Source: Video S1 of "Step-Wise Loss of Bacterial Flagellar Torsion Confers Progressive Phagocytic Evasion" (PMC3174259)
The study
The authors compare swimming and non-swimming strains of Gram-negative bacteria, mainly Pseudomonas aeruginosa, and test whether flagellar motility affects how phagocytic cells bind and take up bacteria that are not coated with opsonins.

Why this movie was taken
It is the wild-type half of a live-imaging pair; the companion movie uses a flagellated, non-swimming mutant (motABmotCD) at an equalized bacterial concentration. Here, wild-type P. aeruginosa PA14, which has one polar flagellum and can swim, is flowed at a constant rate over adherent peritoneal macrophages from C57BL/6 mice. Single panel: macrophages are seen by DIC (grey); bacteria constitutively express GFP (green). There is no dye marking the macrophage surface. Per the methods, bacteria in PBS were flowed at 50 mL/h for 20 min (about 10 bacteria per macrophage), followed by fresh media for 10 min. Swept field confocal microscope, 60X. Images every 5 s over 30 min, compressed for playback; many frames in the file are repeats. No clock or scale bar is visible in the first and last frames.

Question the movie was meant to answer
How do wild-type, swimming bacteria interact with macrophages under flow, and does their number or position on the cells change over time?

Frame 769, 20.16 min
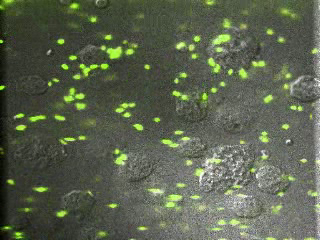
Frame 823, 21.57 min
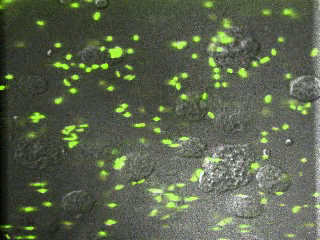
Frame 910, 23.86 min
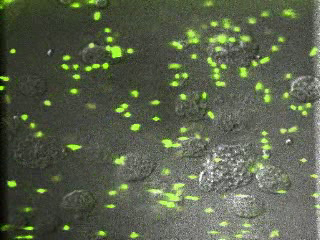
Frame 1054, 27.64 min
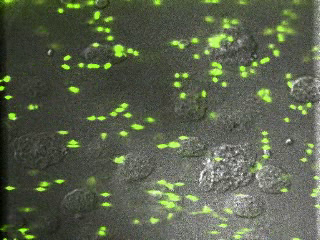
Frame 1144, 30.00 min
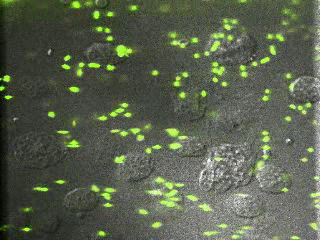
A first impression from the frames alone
Held bacteria line up in rows and columns that extend past the visible macrophage edges. Frames: from about 20 min, separate held rods form lines: a row under the upper-left macrophage that continues well left of its visible body, a short column rising from its right end, a near-straight column of four or five spots above the clump's right-hand neighbour, and an arc outside the upper-right cell. Several persist to 30 min. The notes treat the outlying rods as substrate or an unseen margin one at a time; their repeated linear arrangement is not explained. Inference: bacteria may be decorating thin lamellae, filopodia, retraction fibres or extracellular threads invisible in this DIC. The upper-left cell's left edge also draws in during the run, which could leave fibres behind. Alternatives are flow streamlines, wakes behind bound rods, or chance.

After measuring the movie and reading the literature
Straight lines of stuck bacteria match chance
In one film, bacteria held near macrophages form groups that look like rows and columns, but straight rows are no commoner than chance predicts; one curved string beside a cell is longer than chance, and what holds it cannot be told without stains.

What cannot be tested comes first: there is no membrane, actin, DNA or matrix stain and no cell-free glass, so nothing here can show what holds these bacteria. There is one wild-type movie; its mutant partner has only 16 held points, too few to test for lines.

The groups are real. All four named groups appear from about 20 minutes and mostly persist to 30, and the published still shows them. Their geometry is less impressive. Only one of four, the right column, is a straight run of four rods. The upper-left row and column scatter 3 to 5 pixels off any line, and the upper-right arc is curved.

Straight runs are no commoner than chance: two in the field against 1.6 after a small random shift of each rod, and none or fewer than expected at other widths. The right column passes through a debris particle and filled in between rods present since about 5 minutes; the upper-left column did not grow outward.

Some results go the other way. Loosely aligned triplets exceed the null average in 15 of 15 overlapping settings, below p=0.05 in six. At 27-30 minutes they number 44 against 28, also above a null that keeps distance to cells (p=0.027), but the excess weakens at shorter and longer radii. The longest chain, eight rods against about five, is the upper-right arc. The test has only 40% power for four added lines. The absence of an excess before 20 minutes is uninformative at that density. Loose curved stringing may therefore be partly real.

Fibres are not supported. Averaged DIC shows no thread, though it could miss one. The left end of the upper-left row lies beyond the cell's earliest visible edge and was occupied mostly before the cell's late shift, so retraction during this film does not explain it. Older trails remain possible. Motion evidence that outlying rods sit on the dish is weak: 36% of those farthest from cells moved.

The groups appear as holding jumps. Held objects rise from 52 to 92 with the total steady near 103, switching at 19.6 minutes; the mutant shows a similar jump at 22.4. Methods put the media change at 20 minutes. Cause is inferred.

The paper reports accumulation, not alignment. The nearest work shows macrophage filopodia holding surface-bound E. coli. Conclusion: straight rows are chance; one curved string is unresolved.

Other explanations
1. Invisible thin macrophage margin, filopodia, or older membrane/matrix trail under the upper-right arc or other strings (about 0.2). For: the arc of 8 and the loose 16-px excess; the last three upper-left row rods lie along the cell's lower edge. Against: nothing in averaged DIC, which could miss thin membrane; held density near cells is only weakly raised (1.4x at 0-4 px, 0.7x at 4-8, 1.4x at 8-12).
2. Fibres left by the upper-left cell retracting during the film (about 0.03). For: the cell shifted about 5 px right between 20-22 and 28-30 min; the rod near the row's right end moved +5 px, the leftmost +2. Against: the left rods arrived at about 17-21 min, mostly before that shift, at x 56-68, outside the cell's earliest visible edge at about x=75.
3. Flow streamlines or wakes (about 0.07). Triplet directions are spread (12/15/11/6), but the flow axis was not measured, so this is disfavoured, not excluded.
4. Extracellular DNA or bacterial polysaccharide (about 0.03): no stain, untested.
5. Compression artefact (about 0.02): spot shapes are affected, but the published 30-min still shows the same groups.

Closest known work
Nearest: PMC3791455 (opened by keyword): macrophage filopodia hold surface-bound E. coli outside the cell body, then a lamellipodium lifts them. Same: bacteria held by thin protrusions. Differs: individual fimbriated E. coli, protrusions visible in DIC; the passages read describe no rows. What would be left as new is only a string of P. aeruginosa along an unseen edge or trail, not shown here.
PMC6750930 (opened by keyword): mouse peritoneal macrophages leave membrane particles where filopodia and lamellipodia retract; no bacteria in the passages read.
PMC7275075 (opened by keyword): flow and curvature direct P. aeruginosa to the lee of obstacles; no macrophages.
PMC5155295 (opened, Introduction to Discussion in part): P. aeruginosa swims slower and pauses more on host cells than glass, through pili; no held lines.
Searches on bacteria along retraction fibres, filopodia, nanotubes and DNA traps gave no title or opening describing such rows.

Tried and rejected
Uniform-random null (p<0.001 at 16 px) set aside because held rods cluster locally. Straight-run search: no excess at three widths. Pre-20-min negative result dropped as evidence after subsampling showed no power at 49 points. DIC averaging for threads: none seen. In-film retraction: timing and position disagree. Flow axis from elongated short-lived objects: not trusted because of a shared horizontal pixel bias. Rod tracking: incomplete, 52 of 119.

